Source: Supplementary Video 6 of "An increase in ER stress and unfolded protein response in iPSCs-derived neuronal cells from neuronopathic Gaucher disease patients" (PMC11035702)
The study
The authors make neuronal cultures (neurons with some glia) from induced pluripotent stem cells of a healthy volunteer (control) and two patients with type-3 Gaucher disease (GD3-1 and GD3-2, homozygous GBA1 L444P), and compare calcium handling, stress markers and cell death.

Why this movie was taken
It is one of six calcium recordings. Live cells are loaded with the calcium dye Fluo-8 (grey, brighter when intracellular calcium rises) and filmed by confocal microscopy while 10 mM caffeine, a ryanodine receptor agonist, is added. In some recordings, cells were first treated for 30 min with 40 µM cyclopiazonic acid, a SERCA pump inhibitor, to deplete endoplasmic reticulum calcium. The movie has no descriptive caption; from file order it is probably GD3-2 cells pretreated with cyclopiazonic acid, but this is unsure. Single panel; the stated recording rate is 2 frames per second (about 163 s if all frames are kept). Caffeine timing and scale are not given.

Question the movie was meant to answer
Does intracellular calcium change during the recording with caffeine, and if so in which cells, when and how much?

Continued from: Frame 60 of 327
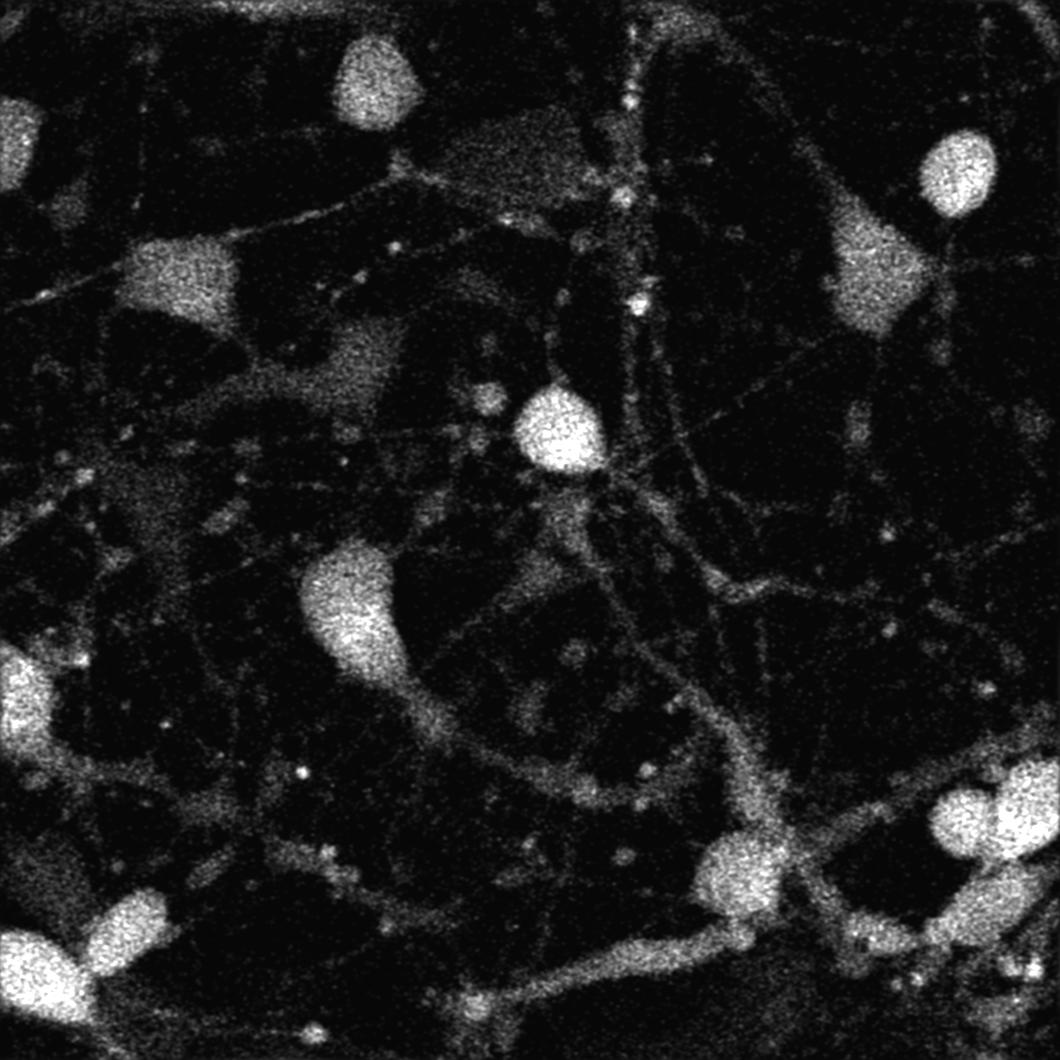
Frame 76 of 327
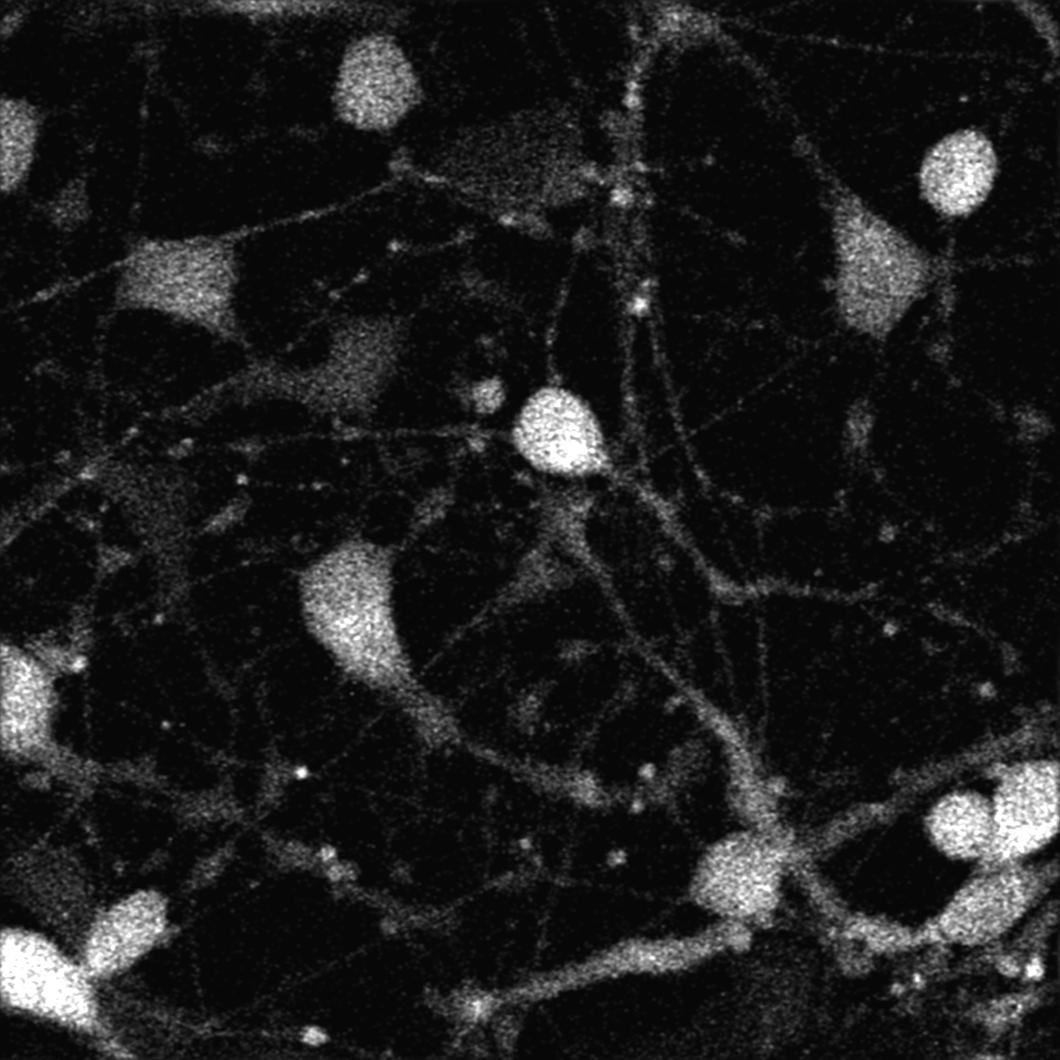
The somata are most rounded now, while their calcium signal continues down. The small cell near the bundle has become almost circular, its length-to-width ratio about 27 percent below baseline and its outline about 14 percent larger; the central soma and the elongated lower-left cell are rounder too. Other somata, such as the upper-left neuron, keep their shape. Osmotic swelling or released adhesion tension could round some cells and spare others.

Fluo-8 in the top, top-right and tapering neurons is now 4 to 6 percent below baseline, so their earlier step has fully reversed. The large lower-left cell is the exception: it drifts up to about 15 percent above baseline. That may be a small late calcium rise or a change in how the cell lies in the section. Caffeine release in companion recordings peaks at about this delay and is several times larger in most cells, so a depleted store fits if caffeine arrived with the disturbance.

The arching process near the upper-left somata is now a smoother, nearly continuous thread, which favours relaxation there, although other thin neurites keep beads.

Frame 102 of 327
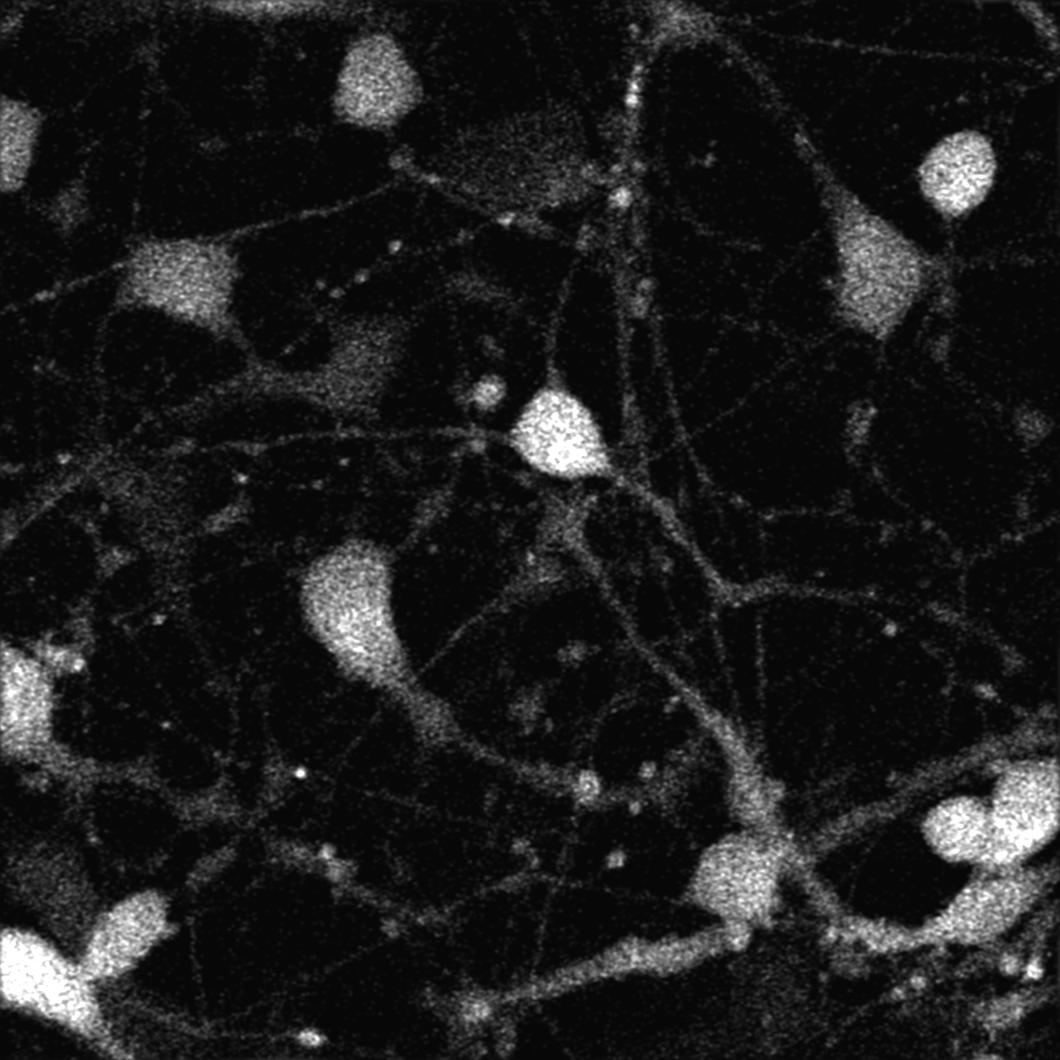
The neurons pass 51 s without a caffeine-like rise; most somata instead slip further below their starting Fluo-8 level, by about 9 percent in the tapering, top and top-right neurons. Bleaching, dye loss or lower resting calcium could each do this. The central soma stays near its baseline and the large lower-left cell remains about 14 percent above it, so the drift is not uniform. If caffeine arrived near frame 26, ryanodine receptors have had ample time to empty a loaded store, so depletion becomes more plausible, but late addition or non-responsive cells remain possible.

The rounded cells begin to recover their shape: the small cell near the bundle starts to lengthen and the central soma tapers again into its processes. Slow volume regulation or returning tension could do this.

One structure goes the other way. A swelling near the end of the tapering neuron's process, where a thinner neurite crosses it, becomes compact and about a third brighter. It could be local calcium or dye accumulation in a varicosity, or a bead of the crossing neurite rising into focus. Beads below the upper-left process are still discrete, so recovery is not general.

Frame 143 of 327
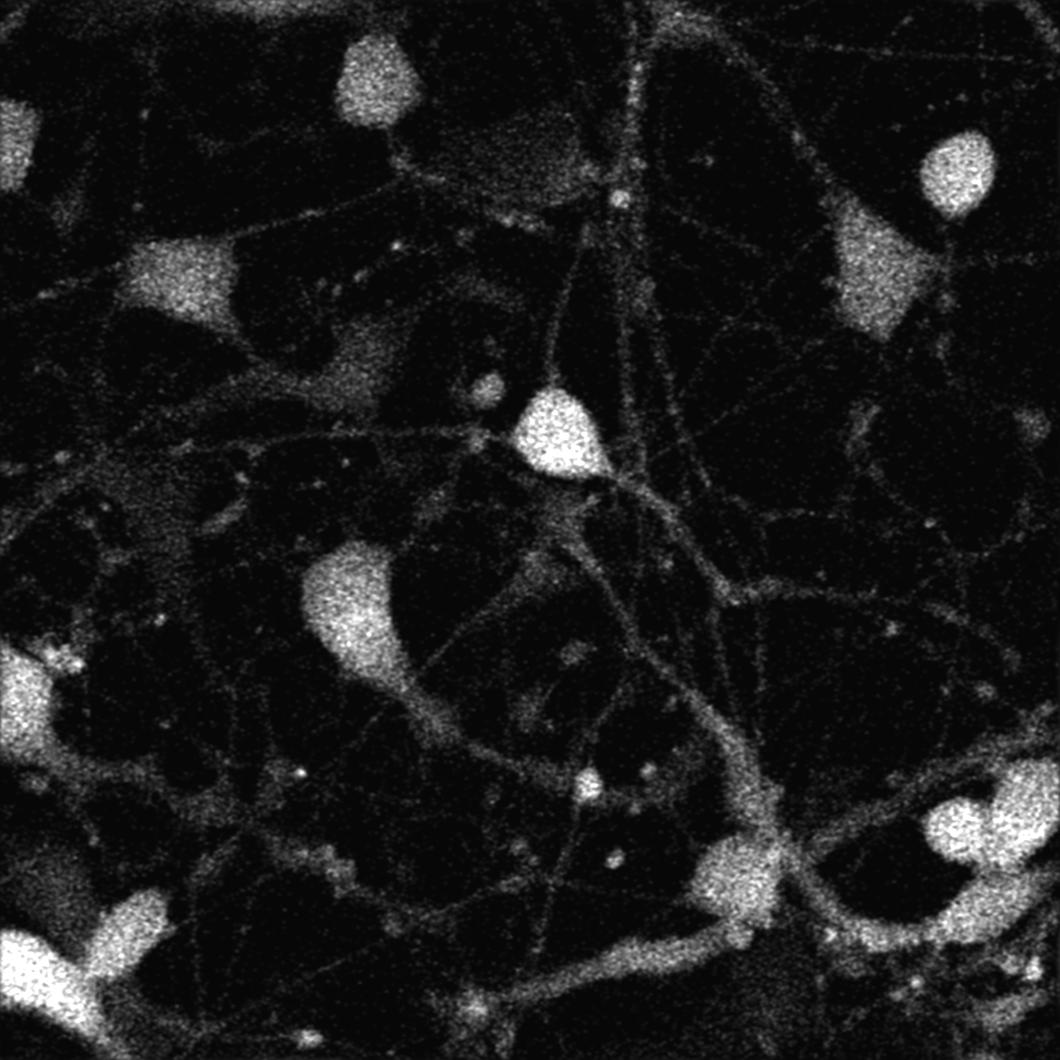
The neurons show no delayed release by about 71 s: somatic Fluo-8 is flat or drifts down slightly, to 10 to 12 percent below baseline in the top, top-right and tapering neurons, with no wave. An emptied store normally opens store-operated calcium channels; if that has happened here, any entry is matched by extrusion, or is too small to detect. The slow dimming could be bleaching or dye leak, but no soma loses its dye abruptly, so there is no sign of membrane rupture among these neurons.

Shape recovery continues. The small cell near the bundle regains much of its elongation, while the central soma and the lower-left cell recover more slowly.

The clearest local gain is the swelling on the tapering neuron's process, which is now nearly three times as bright as at the start of the recording. The thin neurite crossing beneath it clears at the same time. A varicosity filling with cytoplasm or calcium is possible, but a crossing neurite gradually coming into focus would explain both changes, and nothing spreads from it into either process. Beads below the upper-left process and along the top of the studded tract become less distinct.

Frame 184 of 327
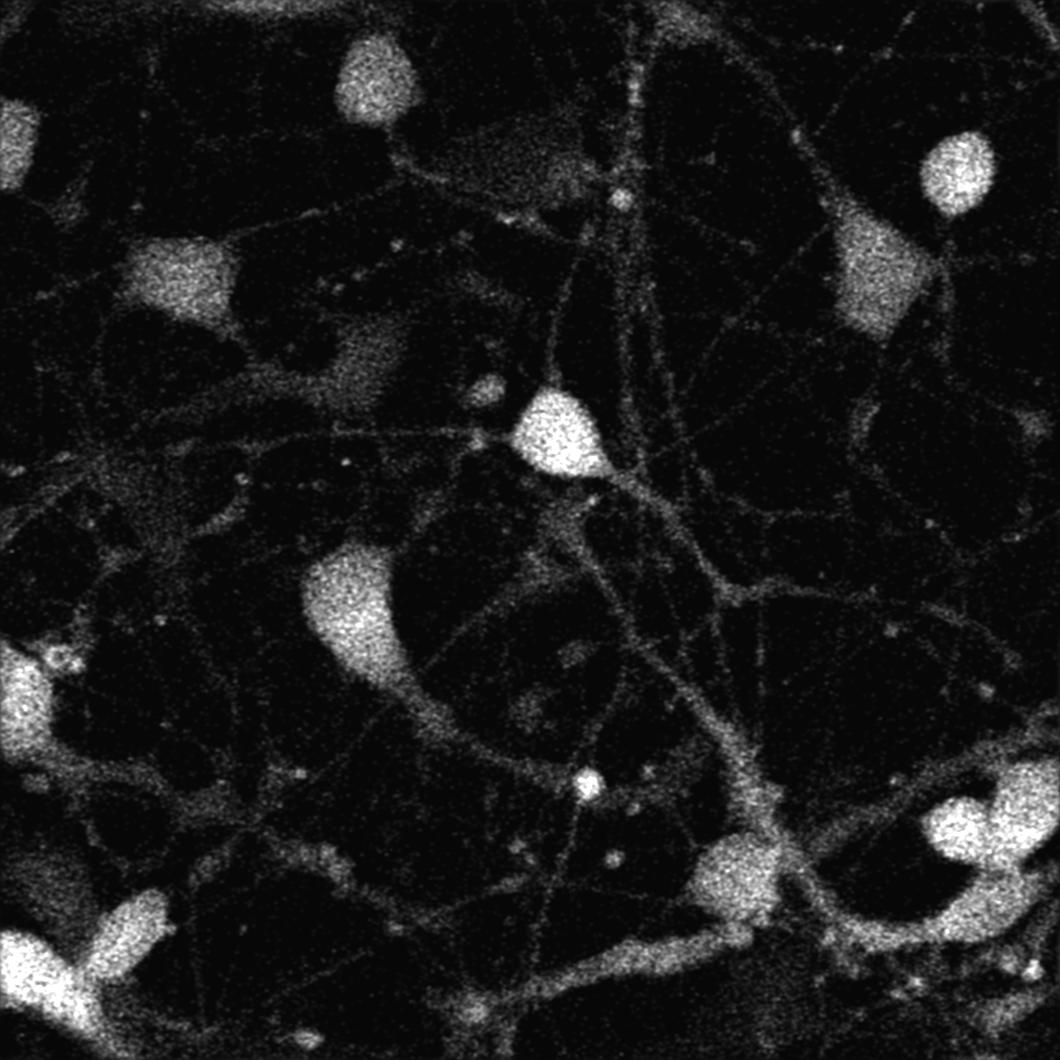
The neurons pass 92 s with no network-wide rise. The brightest somata, such as the central one, sit partly at the top of the display range and could hide a small increase, but the dimmer triangular and upper-left neurons have ample headroom and only drift slightly down. A large store release is therefore unlikely in them.

The small cell beside the bundle differs: its centre brightens slowly, from about 8 to about 14 percent above baseline, while the large cell touching it stays 8 percent below. Uncompensated leak or store-operated entry could raise calcium slowly in one cell. However, it is also still changing from a rounded to an elongated form, so a changing optical section could contribute.

The swelling where a thin neurite crosses the tapering neuron's process brightens further and rounds up, to more than three times its starting level. A small bright sphere below the tapering neuron fades over the same interval. Opposite changes in nearby objects fit slow focal or positional drift, although filling of a varicosity remains possible. A drained store, unresponsive receptors and caffeine not yet added all remain possible.

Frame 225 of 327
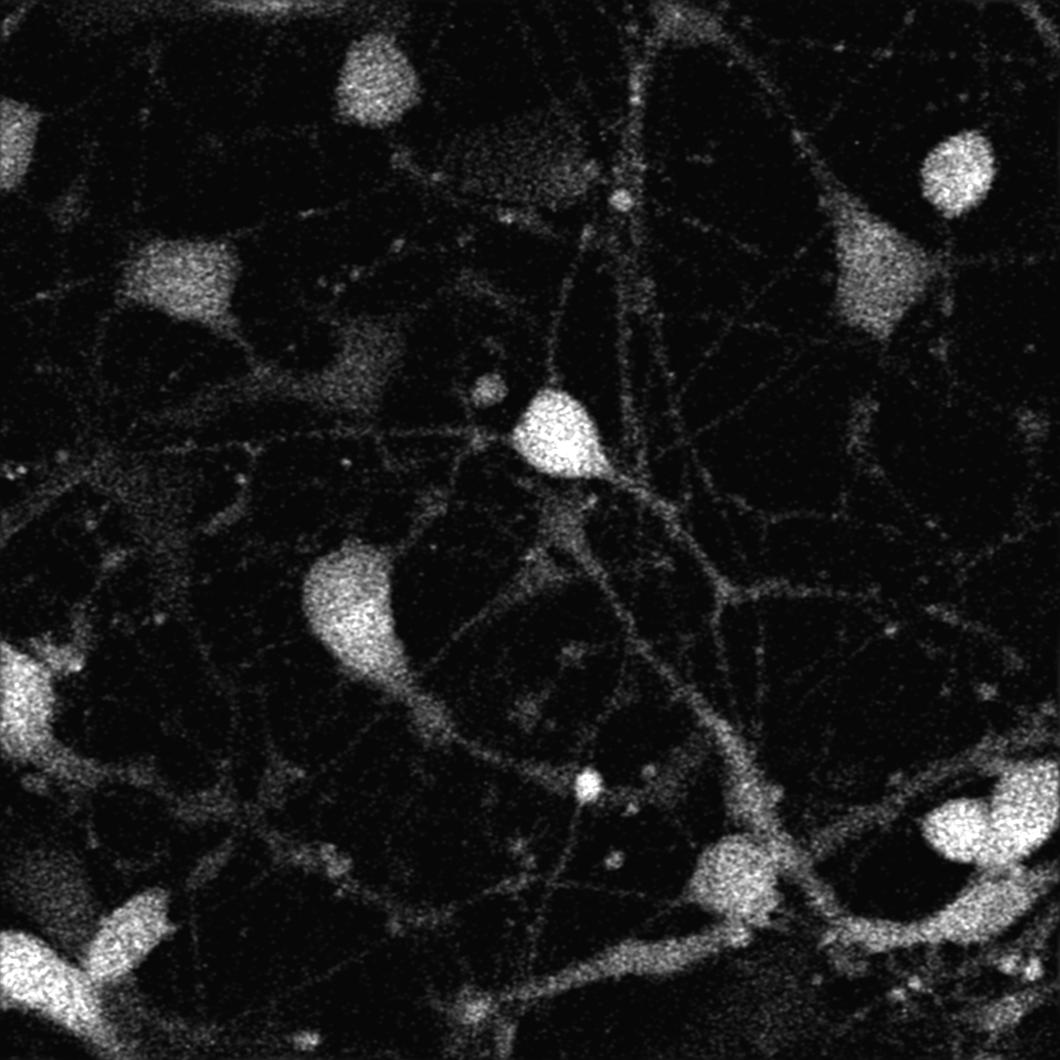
The neurons still give no shared calcium response at about 112 s. The central soma and the soma beside the bundle stay near their earlier levels, the triangular and upper-left neurons drift down by a few percent, and no transient or wave passes between them. The small cell beside the bundle holds its raised level, about 14 percent above baseline, without spreading it to the large cell it touches. Removal therefore still roughly matches leak and entry in most cells. The signal cannot show whether caffeine is present.

The swelling on the tapering neuron's process stops brightening and levels off. Some thin neurites look less continuous: the arching process near the upper-left somata and the fine process beneath the round cell next to the triangular neuron fade into fainter threads. The small round body beside the central neuron, which is the loose sphere that settled there after the disturbance, also dims slightly. Because nearly smooth processes fade without forming new spaced swellings, slight focal drift or bleaching fits better than renewed beading.

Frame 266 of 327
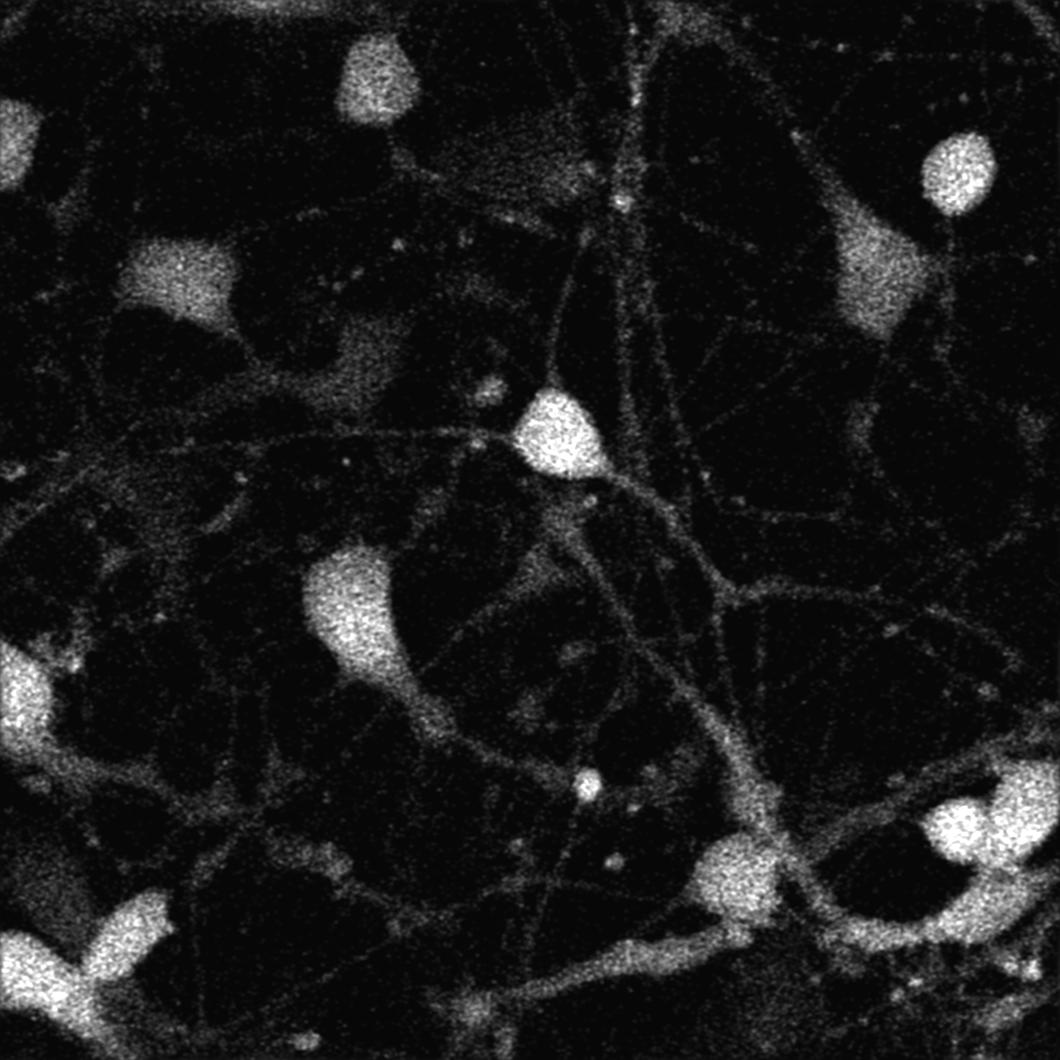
The neurons reach about 133 s without a caffeine-like rise. The central soma and the tapering and triangular neurons change by no more than about 2 percent, and nothing spreads along the neurites joining them. Companion recordings, probably of uninhibited patient cells, stay raised for tens of seconds after caffeine, so a response of that kind would not have slipped between frames here. This fits a drained store, unresponsive receptors or caffeine not yet added.

The small cell beside the bundle edges up again, from about 14 to about 18 percent above baseline. Part of it now saturates the display, so the true gain may be larger. Its large neighbour also rises a little but stays below baseline. A slow, one-cell rise over more than a minute is unlike ryanodine receptor release. It suggests weak calcium control in that cell, or a slow change in its shape or depth.

The swelling on the tapering neuron's process begins to dim slightly, and the settled sphere beside the central neuron fades further. The thread beneath the round cell near the triangular neuron looks more continuous, which fits small focal shifts better than progressive neurite damage.

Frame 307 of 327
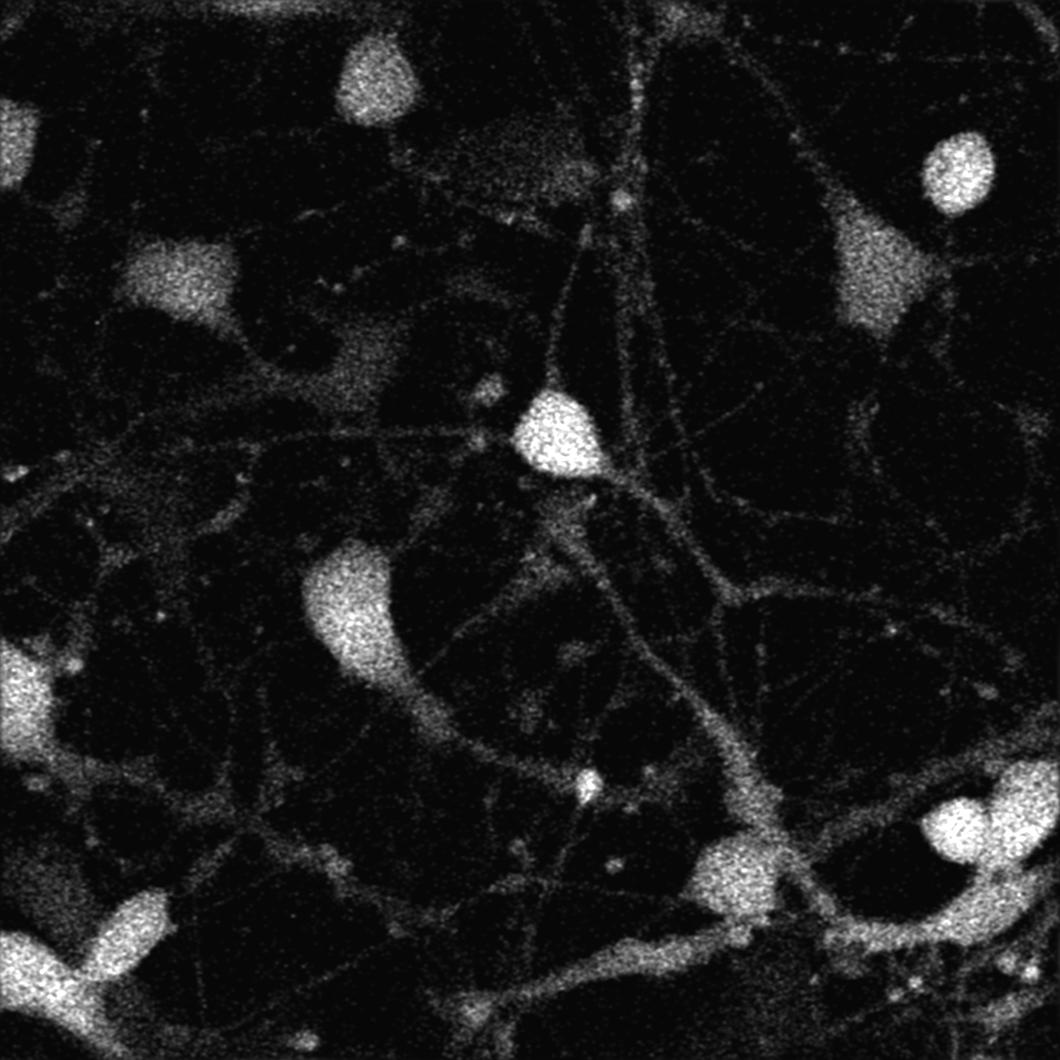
The neurons stay without a shared response to about 153 s. The central, tapering and triangular neurons hold nearly level, with no wave along the neurites joining them. The small cell beside the bundle stops climbing and stays about 18 percent above baseline, while the large lower-left cell, raised earlier in the recording, has now sunk below its own baseline. The two cells therefore changed independently, which argues against a common stimulus acting late. The thread beneath the round cell near the triangular neuron fades again; with most somata steady, this fits small focal shifts.

Only about 10 s of recording remain, so "caffeine not yet added" is now unlikely: a recording meant to capture the response would hardly leave so little time after addition. If caffeine arrived with the disturbance near frame 26, the absence of a large rise fits cyclopiazonic acid having let the store leak empty, with extrusion balancing any entry through store-operated channels. Ryanodine receptors that are scarce or unresponsive would look the same. Companion recordings that are probably patient cells without the inhibitor do respond strongly, which favours depletion, but their line and treatment are inferred from file order.

